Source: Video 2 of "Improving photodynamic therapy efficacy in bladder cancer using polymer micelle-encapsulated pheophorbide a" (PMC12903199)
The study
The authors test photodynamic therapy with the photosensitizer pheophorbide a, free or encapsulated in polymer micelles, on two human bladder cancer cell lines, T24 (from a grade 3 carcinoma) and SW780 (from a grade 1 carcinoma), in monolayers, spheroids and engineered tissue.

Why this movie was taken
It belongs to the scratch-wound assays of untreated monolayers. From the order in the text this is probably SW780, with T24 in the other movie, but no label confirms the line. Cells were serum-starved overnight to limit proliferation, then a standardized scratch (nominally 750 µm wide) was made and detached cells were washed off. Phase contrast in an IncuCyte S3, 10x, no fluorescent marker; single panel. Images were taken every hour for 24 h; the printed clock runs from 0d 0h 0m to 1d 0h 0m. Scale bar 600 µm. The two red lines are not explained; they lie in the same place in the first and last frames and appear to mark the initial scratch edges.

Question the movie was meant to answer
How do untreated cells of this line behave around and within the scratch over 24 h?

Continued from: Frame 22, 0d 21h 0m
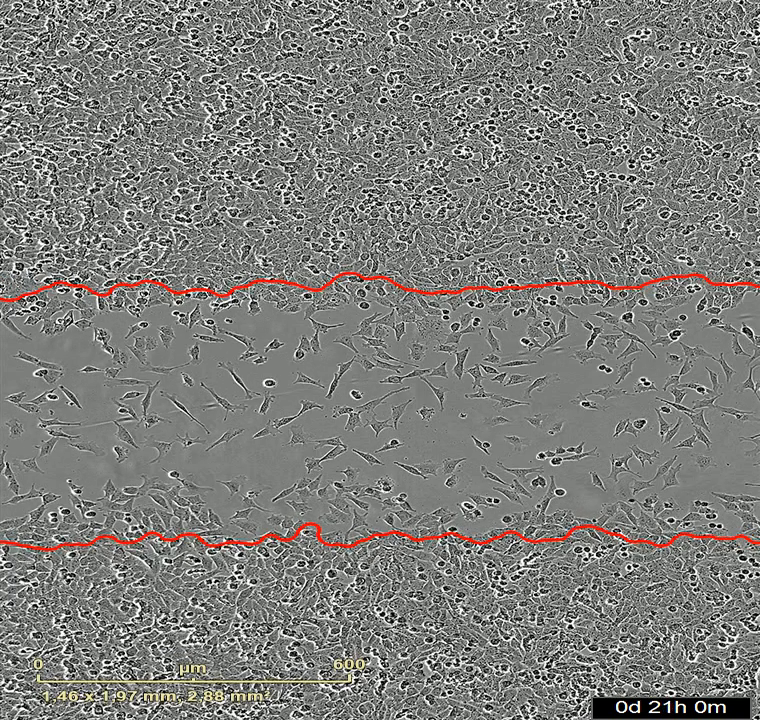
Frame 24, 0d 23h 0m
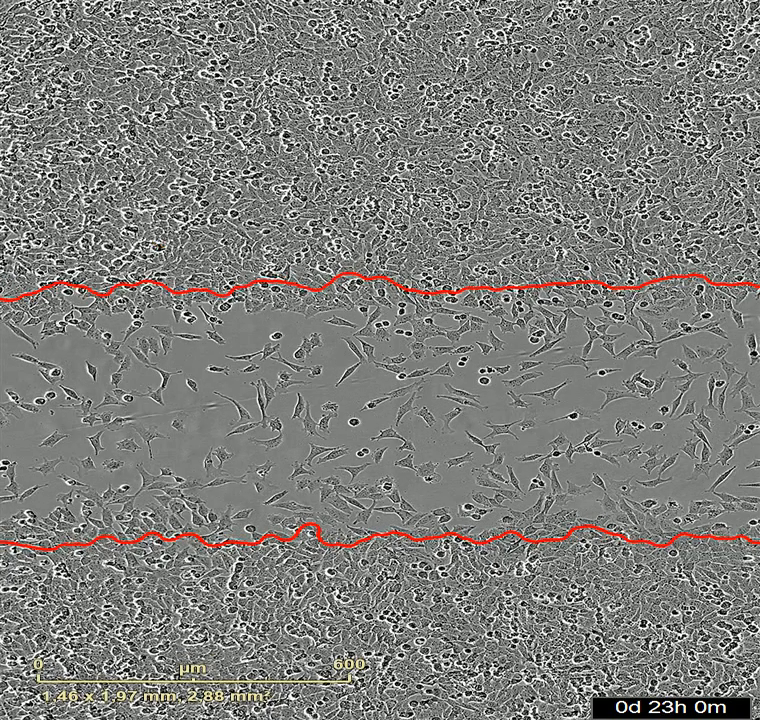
The cells still disperse, divide and readhere without sealing the wound. Below the upper edge, a star-shaped cell at 22 h is a single bright round body almost in place at 23 h, fitting mitotic entry. Nearby, a spindle about 110 µm long at 21 h stretches to roughly 140-150 µm at 22 h and is gone by 23 h, with only shorter cells there. Rear retraction after prolonged stretching is likely, though its identity is uncertain.

Near the lower front, the ambiguous row of rounded bodies gives way to spread spindles by 22-23 h. This favours viable cells rebuilding integrin adhesions, whether or not they had divided. A rounded body on a ruffled cluster nearby barely changes, so recovery still varies.

The two sides now differ. The upper margin looks flatter and more continuous, but stays only about 70-85 µm deep in places. Bare substrate persists between it and the escaped cells, so they are not visibly pulling the sheet behind them, as expected of weak cohesion. Beyond the lower edge, cells pack more densely, covering nearly half of the zone 150-200 µm out, up from about a third at 21 h.

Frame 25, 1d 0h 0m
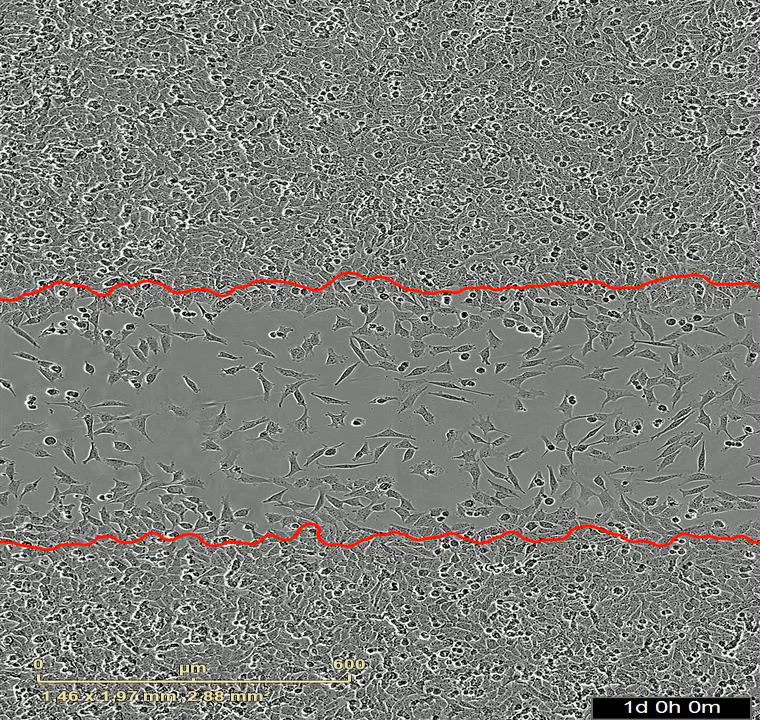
By 24 h the cells have populated the scratch as scattered individuals but have not sealed it: they cover about 60% of the gap and 45% of its middle third. In the last hour the clearest change is again probable division. The star-shaped cell that rounded up below the upper edge at 23 h becomes two touching bright bodies almost in place, beside a spread cell. Spread, round, then paired in three successive hours is about as clear a cytokinesis as hourly images can show. Nearer that edge, several spread cells give way to a cluster of rounded bodies, which could be division, weakened adhesion or both. Meanwhile a small opening in the margin behind them shrinks, probably because its bordering cells spread, so minor defects can still fill locally.

The continuous upper margin stays only about 60-90 µm deep in places, while polarized spindles and bare substrate persist across mid-gap; beyond the lower edge the cells are packed more deeply. Taken together, early individual crawling colonized the gap and division probably added cells, without collective closure. Weak cohesion fits this, but junctions were not measured and the scattering, more T24-like than SW780-like by E-cadherin, cannot settle the cell line.

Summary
Scratching frees the edge cells of this bladder carcinoma sheet from crowding on one side. Their response resembles scattering more than cohesive sheet migration. Processes cross the marked edges by 1 h and whole cells by 3 h, probably through Rac-driven lamellipodia and new integrin adhesions. From 6 h, cells leave individually, many as spindles, at up to about 35 µm/h but with speeds that differ between neighbours. By 11 h both loose fronts flank a sparse middle, and by 16 h single cells occupy the whole width. A chain that nearly crossed at 13 h broke apart by 15 h.

From about 5 h, and more often after 15 h, cells round up in place, pair and respread, so division probably adds to migration. Cover of the middle third rises from about 10% at 11 h to 25% at 16 h and 45% at 24 h. The nearly closed margins stay about 50-100 µm deep for most of that time, and only the lower one clearly thickens after 20 h. Bare substrate persists. Distances across the gap use the printed field height, because the image is squeezed in that direction; the gap then starts about 690 µm wide.

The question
Untreated cells of this line enter the scratch early, mainly as individuals, and populate it without closing it by 24 h, when they cover about 60% of it. The frames at 3, 6 and 11 h show this dispersal. Those at 16, 20 and 24 h show the gap filling with separate cells while the dense margins advance little. Survivors left inside the scratch also spread and sometimes move, and at 3 h two floating cells appear to have settled there, so not every cell came from an edge.

The companion movie, presumably the other line, behaves differently: a continuous sheet with broad lamellipodia covers a gap of similar width by about 22 h. Scattering is therefore not a general result of this assay.

The movie answers the descriptive question clearly, for one field. It answers only partly how much is migration and how much division, because hourly images lose cell identity. It cannot confirm the line: other work found E-cadherin in SW780 but not T24 (PMC4107965), which makes scattering look more T24-like, but no marker tests that here.

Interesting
1. Cells in the gap probably keep dividing despite starvation. Spread cells round up almost in place and pairs follow, as in one cell that is spread at 22 h, round at 23 h and paired at 24 h. Free space may relieve contact inhibition. I am fairly confident that some divide, but not that the rate exceeds the sheet's. A FUCCI reporter or EdU, with mitomycin C controls and 10 min imaging, would test this.

2. Escaped cells neither pull the sheet nor keep their contacts. The 13 h chain breaks, and bare patches separate leaders from the upper margin at 24 h. Weak cadherin adhesion or contact inhibition of locomotion could explain it; in neural crest, E-cadherin represses the latter (PMC4552721). I am confident of the pattern, not the cause. E-cadherin and N-cadherin staining, E-cadherin re-expression and tracking of cell collisions would separate these.

3. Rounding here is often long-lived and can reverse. One mid-gap survivor stays rounded from 8 h to about 20 h, then spreads from 21 h without dividing. On the sheet, about a fifth of the rounded cells present at 4 h can still be matched in place at 8 h, too long for normal mitosis. Rounded bodies there also roughly triple by 17-18 h, though crowding, contrast and focus make that count rough. Crowding might extrude cells, or they might be dying or loosely attached. Caspase-3/7 and phospho-histone H3 labelling, plus replating of shed cells, would distinguish them.

